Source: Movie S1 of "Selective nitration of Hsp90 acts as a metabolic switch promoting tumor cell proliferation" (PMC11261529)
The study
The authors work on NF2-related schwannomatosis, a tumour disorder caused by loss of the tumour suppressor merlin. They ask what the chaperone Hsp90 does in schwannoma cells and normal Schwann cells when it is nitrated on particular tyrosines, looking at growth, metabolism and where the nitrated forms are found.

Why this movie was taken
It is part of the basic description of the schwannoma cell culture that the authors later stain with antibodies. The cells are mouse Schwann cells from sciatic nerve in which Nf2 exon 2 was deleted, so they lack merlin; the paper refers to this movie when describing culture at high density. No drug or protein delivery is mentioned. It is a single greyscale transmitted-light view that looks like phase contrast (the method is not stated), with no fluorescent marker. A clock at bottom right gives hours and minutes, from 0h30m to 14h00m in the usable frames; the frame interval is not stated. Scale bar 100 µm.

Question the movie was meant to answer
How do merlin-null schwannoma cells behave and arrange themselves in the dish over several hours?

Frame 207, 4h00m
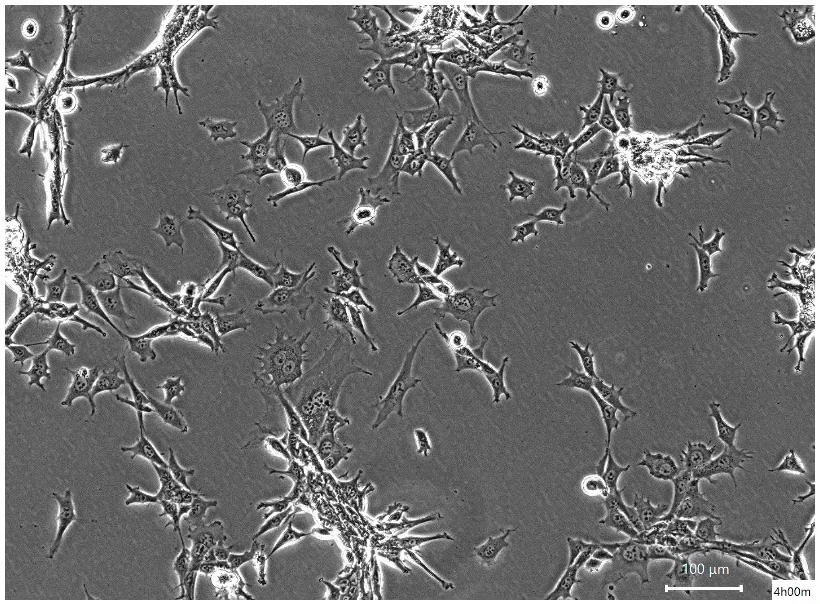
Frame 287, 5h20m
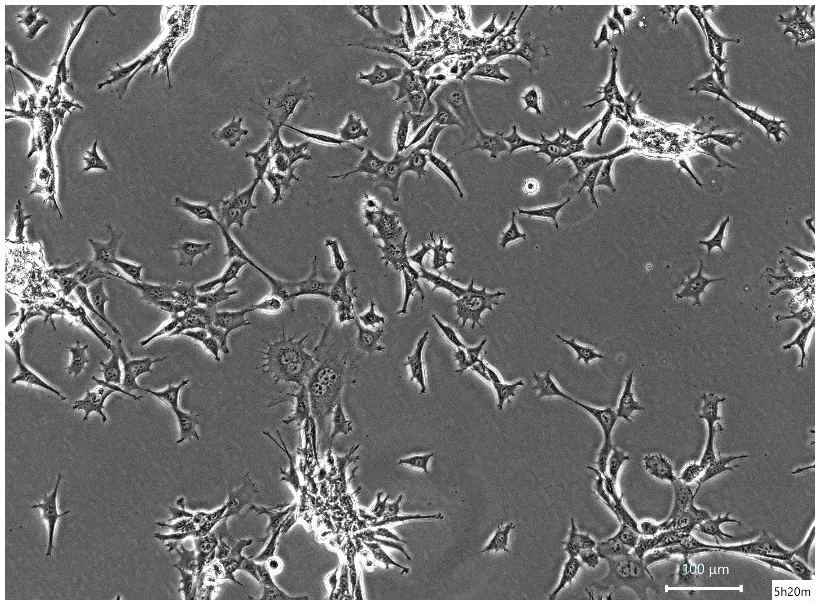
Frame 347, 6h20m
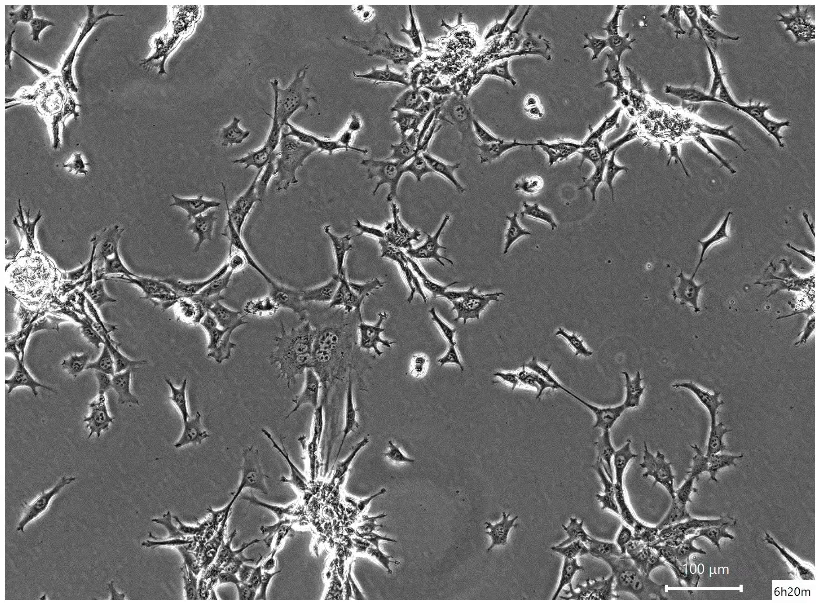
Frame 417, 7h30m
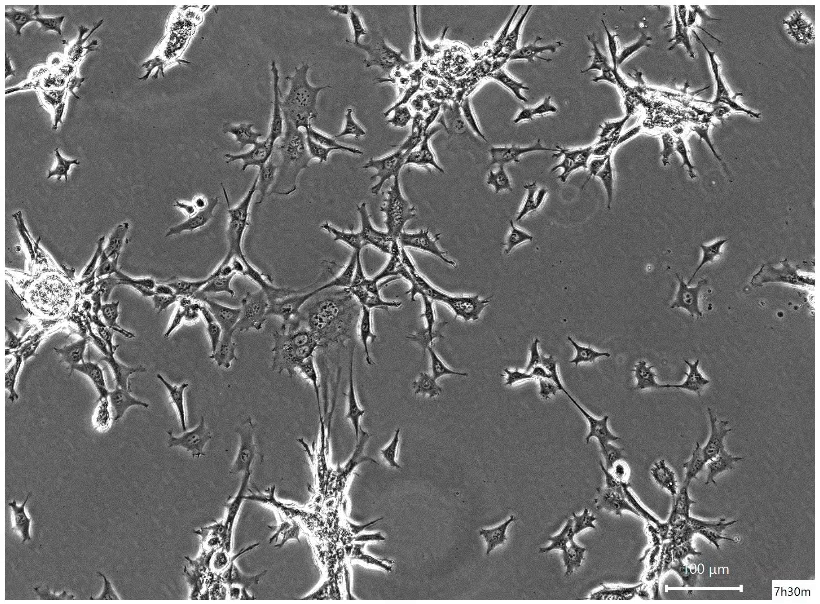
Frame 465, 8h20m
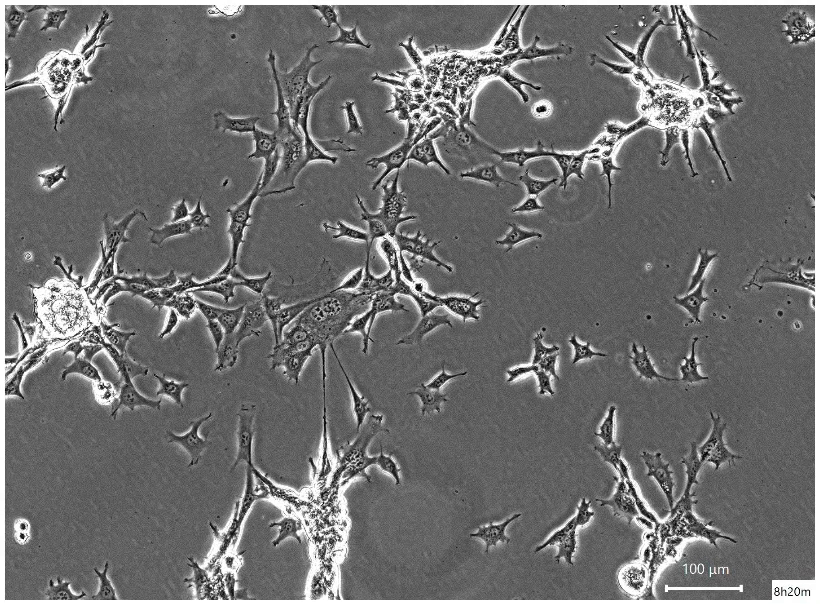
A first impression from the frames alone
The culture dewets: flat islands become compact masses and bare substrate grows despite continuing divisions. Seen: islands are flat and spread until about 3h30m; by 14h00m smooth-edged, nearly round masses sit beside bare substrate, and covered area falls from about 37% to about 24% (earlier measurement, halos included). Known: tissues dewet when contraction and cell-cell cohesion exceed substrate adhesion. Inference: the unusual point is that a merlin-null culture, expected to overgrow, loses coverage. High Rac activity after merlin loss would by itself favour spreading, so contractility, cadherin adhesion or loss of the coating may dominate. The onset at 4-6 h suggests a threshold or a slow change in the dish.

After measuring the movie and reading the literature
Schwannoma cells gather into compact clumps, baring the dish
Over 14 hours in one field, Schwann cells lacking merlin pull together from flat patches into thicker clumps and leave more bare dish even though some cells keep dividing, which is the cluster formation this movie is named for and which another lab had already described in similar cells.

This is one field of one movie with no normal or merlin-restored cells, so it can show what the cells do, not why.

Merlin-null Schwann cells start as flat, connected patches with a few mounds and end as thick clumps joined by thin bridges. There are 82 real images, 10 min apart, and the stage hardly moves. Cover peaks near 39% at 4.3 h and is 23% at 14 h; a second segmentation agrees at 3 of 3 thresholds, and cover falls in 6 of 6 tiles. Flat area drops from 0.31 to 0.11 while phase-bright area rises from 0.08 to 0.12. Of 4 mounds tracked from 5 h to the end, 3 become rounder and 1, compact from the start, becomes less round. Of 10 rounded cells followed after 5 h, 5 clearly divide and 3 probably do. Estimated flow across the frame is inward in 12 of 12 settings after 3.5 h, so the area is not lost by cells leaving.

Several measurements limit the first reader's account. A compact mound exists from the first frame. Cover rises, levels off, then falls gradually; there is no firm onset at 4-6 h. The central window loses 28% against 45% overall, mostly after 12 h. The left mound came largely from outside, one tile regains cover at the end, and the phase-bright area dips slightly after 11 h.

The best explanation is that cells which touch stay attached, pull in and pile up. The piling up is seen; contraction, adhesion strength, thickness and any role for merlin are inferred. Cell loss was not counted, and a weak coating could contribute.

The reader's surprise that a merlin-null culture loses cover is not justified. The paper names this movie 'cluster formation' and says the cells cluster spontaneously at high density; Figs S3 and 6 show the resulting balls. Figs 1, 3 and S1 contain no usable control picture. PMC10030849, which I opened, had already reported that Nf2-/- Schwann cells form tightly packed aggregates that come off laminin, whereas wild-type cells do not adhere to one another. More division is compatible with less footprint if cells go into thickness.

What is left is small: the time course, and clumping below local confluence, in one field. Normal and merlin-restored cells on a stated coating, with cell number and thickness measured, would decide whether it matters. I score it low: real, easily seen, named by the source and known in print.

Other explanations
1. Segmentation or display artefact: two methods agree, 3 of 3 thresholds, 6 of 6 tiles, steady background. Wider halos on thick mounds would hide, not make, the loss. 0.03.
2. Cells leaving the field: some exit on the right early (about -1.2% of the window by 5 h), but net flux after 3.5 h is inward in 12 of 12 settings. Flow is approximate for fast cells. As main cause 0.03.
3. Death or detachment: small round or blebbing cells and debris occur, and cell number was not counted, so a part cannot be excluded. As main cause 0.06.
4. Weak or ageing coating, with any Schwann cell clumping: not excluded; no normal-cell movie, and no coating given for this dish. It may act together with cohesion. Important contributor 0.35.
5. A density threshold or medium change starting at 4-6 h: no sharp onset and a compact mound at the start speak against it. 0.08.

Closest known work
Nearest: PMC10030849 (opened). Same: mouse Nf2-/- Schwann cells, stable contacts all round, tightly packed aggregates that detach from laminin as spheroids; wild-type cells do not. Differs: there at late confluence; here aggregation starts below 40% local cover within 14 h, clusters still attached. Left as new: only this time course and local cover.
PMC11261529 (source, opened): same movie, named cluster formation; cover not measured.
PMC7005302 (passages): Sox2 overexpression increases clustering of RSC96 Schwann cells; another route.
PMC5340403 (passages): liver cell self-assembly as a cohesion/adhesion balance.
PMC6663865 (passages): same laboratory; poly-lysine and laminin for mouse Schwann cells; no clustering passage found.
PMC11052573 and PMC11908352 (abstracts only): N-cadherin in Schwann cell migration; active wetting in epithelium.

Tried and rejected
Sharp onset: two- and three-segment fits broke at 4.7 h, or 2.8 and 6.8 h, so no firm onset. 30 px border cover: inflated by mask edge handling, replaced by insets. Automatic rounded-cell counts: triggered by mound texture, so no division rate. First circularity series: early values clipped by the frame; redone with tracking and an edge flag. An earlier statement that area-based growth readings would be misled was dropped: the growth assays seen here use dye or DNA content, MTS and nuclei counts. Control movie: none.

